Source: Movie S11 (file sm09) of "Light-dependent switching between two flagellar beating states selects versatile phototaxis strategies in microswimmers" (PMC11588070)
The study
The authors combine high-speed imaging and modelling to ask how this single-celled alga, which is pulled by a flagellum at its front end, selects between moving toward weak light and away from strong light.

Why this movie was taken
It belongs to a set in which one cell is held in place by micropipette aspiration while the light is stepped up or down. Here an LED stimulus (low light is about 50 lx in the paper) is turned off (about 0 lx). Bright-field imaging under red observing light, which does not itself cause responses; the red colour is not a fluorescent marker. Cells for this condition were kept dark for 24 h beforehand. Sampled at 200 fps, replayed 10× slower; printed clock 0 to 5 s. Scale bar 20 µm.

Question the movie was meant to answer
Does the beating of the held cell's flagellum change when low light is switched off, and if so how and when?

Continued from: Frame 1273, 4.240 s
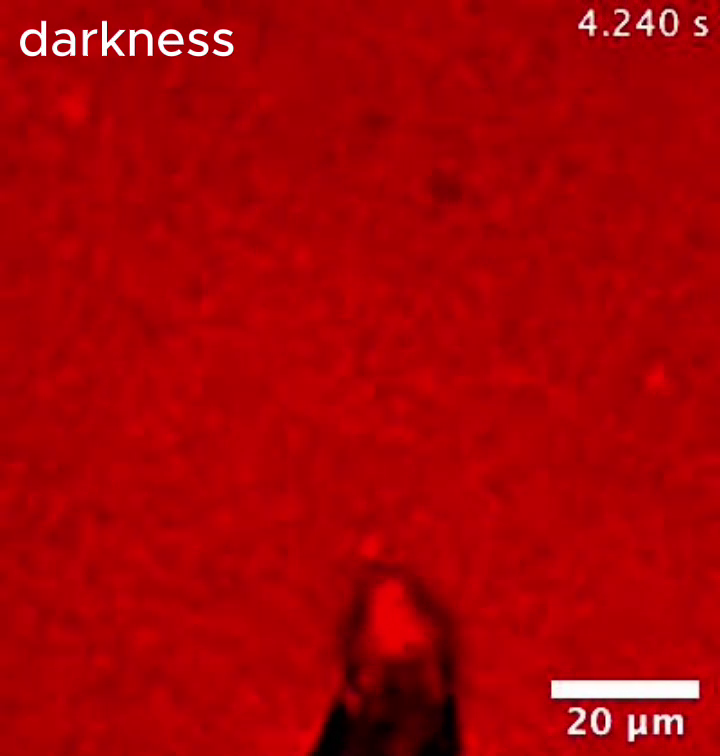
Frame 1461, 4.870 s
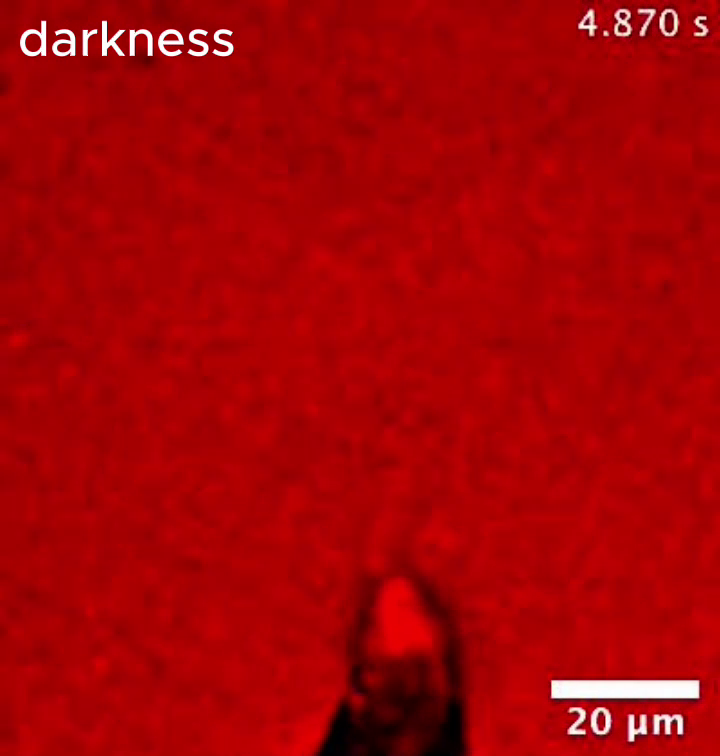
The cell is still beating its flagellum nearly 4 s after lights-off, at about 25 cycles per second, and the visible parts remain ahead of the apex, now on both sides at once. The mark on the far side at 4.240 s lies almost straight ahead at 4.340 and 4.450 s, then is barely visible close to the tip. At 4.660 s a faint streak reaches about 9 µm forward on the far side while a spot sits about 6 µm to the notch side. Fainter paired marks, or a mark on one side and a slanting streak on the other, follow at 4.750, 4.820 and 4.860 s.

One flagellum bent by dynein into a three-dimensional loop would probably cross the focal plane twice, giving such pairs. This supports an open loop held across the front, though the compact spot at 4.660 s could be a particle, since it persists for about three successive views.

The low-light tracings put an arc beside the far flank. No steady wrap is visible here, and the flicker that marked it stays near background, so the dark state probably outlasts the step by seconds, although the full waveform is untraced.

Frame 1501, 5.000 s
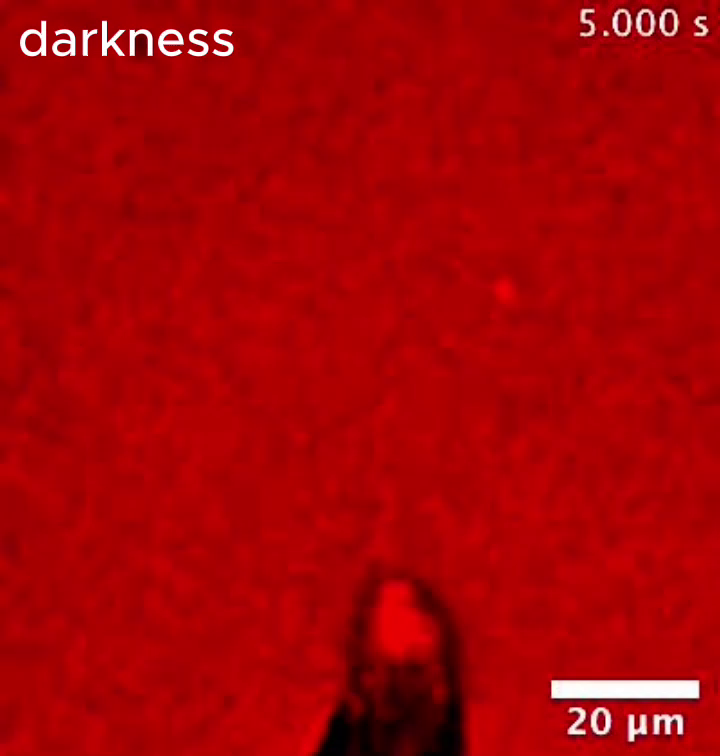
The cell is still beating its flagellum at the end of the record, 4 s after lights-off, with the visible part still ahead of the apex. After the paired marks, a compact spot about 5 µm to the far side appears at 4.890 s, is lost at 4.910 s, is back in nearly the same place at 4.930 s, and returns at 4.970 s, before a small mark touches the apex at 4.980 s. A return every 40 ms, about 25 times a second, fits dynein-driven bends carrying the flagellum through focus and not a drifting particle.

This movie therefore supports a change in beat within about 0.06 s of darkness, when the wrap along the far flank is lost. Beating continues, apparently slowing from about 31 to about 25 cycles per second, and water that came straight back to the tip in low light later moves sideways. The wrap came back briefly at 1.35-1.38 s and perhaps near 4.0 s, but not lastingly. Lasting second-messenger or ion signalling is a plausible cause, but untested here. The untraced distal flagellum leaves the full waveform after 1.67 s open.

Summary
*Euglena* swims by bending one flagellum with dynein; light signals at its base can alter that beat. Here suction holds the cell, removing free-swimming shading and leaving the intensity step as the intended stimulus. In low light the flagellum beats about 31 times a second. Every low-light tracing (0.69-0.99 s) shows a notch-side loop plus an arc beside the opposite flank, a backward wrap, and particles ahead return to the tip at about 50-75 µm/s, fitting a pulling beat. The light is labelled off at 1.000 s. The far-flank arc is last drawn at 1.05 s and gone at 1.06 s, leaving an open notch-side loop. The wrap returns at 1.35-1.38 s; then the loop swings forward, reaching about 16 µm ahead by 1.58 s. Later the visible base keeps moving ahead of the apex, on both sides, to 5.0 s, at about 28 and then 25 beats per second, and water moves mainly sideways. Darkness therefore probably redirects the beat without stopping it. The speed points to second messengers or ions, which are not measured here, rather than gene expression.

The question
Largely answered for this cell. Yes: the flagellum loses its backward wrap 0.05-0.06 s after lights-off, about two beats, and becomes an open loop that goes from sideways to forward over some 0.6 s. All 15 low-light tracings seen show the wrap; after 1.05 s, 28 of 31 dark tracings do not, the exceptions being 1.35-1.38 s. After tracing stops (1.67 s), the rhythmic flicker beside the far flank that marked the wrap stays near background, except for a probable short partial return at about 4.0-4.1 s. The beat rate falls from about 31 to 25 per second, reading 10 ms views in the simplest way. Tracings are the authors' own, the late waveform is untraced, and this is one cell without an unstepped control. In the opposite-step movie (dark to low light) another cell already wraps its flagellum by 0.95 s, just before the light label, so spontaneous switching cannot be excluded. The numbering is explained: the four held-cell files carry printed labels in the reverse order of the caption list, so this is low light to dark.

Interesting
1. The held cell slowly leans or turns. Its apex shifts about 7-8 µm between 0 and 5 s, while the pipette edges shift about 3 µm, and the notch becomes less distinct. Flagellar torque, body-shape change (metaboly) or slipping could cause this. The shift is fairly certain, its cause is not; body roll would also make "notch side" a changing reference. Test: track eyespot and pipette together, with and without a light step.

2. The beat slows in darkness, from about 31 to 28 and then 25 per second, with a brief return to about 29 near 4.1 s, when the wrap also seems to reappear. Rate and shape may thus be set together, for example because a loop held out meets different drag, or because one signal controls both. Confidence is moderate for the slowing, low for the link. Test: repeat at 1,000 frames per second in many cells, with and without the step.

3. Water changes direction after the step: from straight back toward the tip to sideways across the front, at 55-100 µm/s from about 1.35 s, with outward flow off the notch side at 30-60 µm/s. Unchanged suction would not do this, so the force on the cell has probably turned sideways, which in a free cell would cause a turn. Confidence is moderate, since few particles are available and background flow contributes. Test: bead velocimetry before and after the step, with a deflagellated held cell as control.

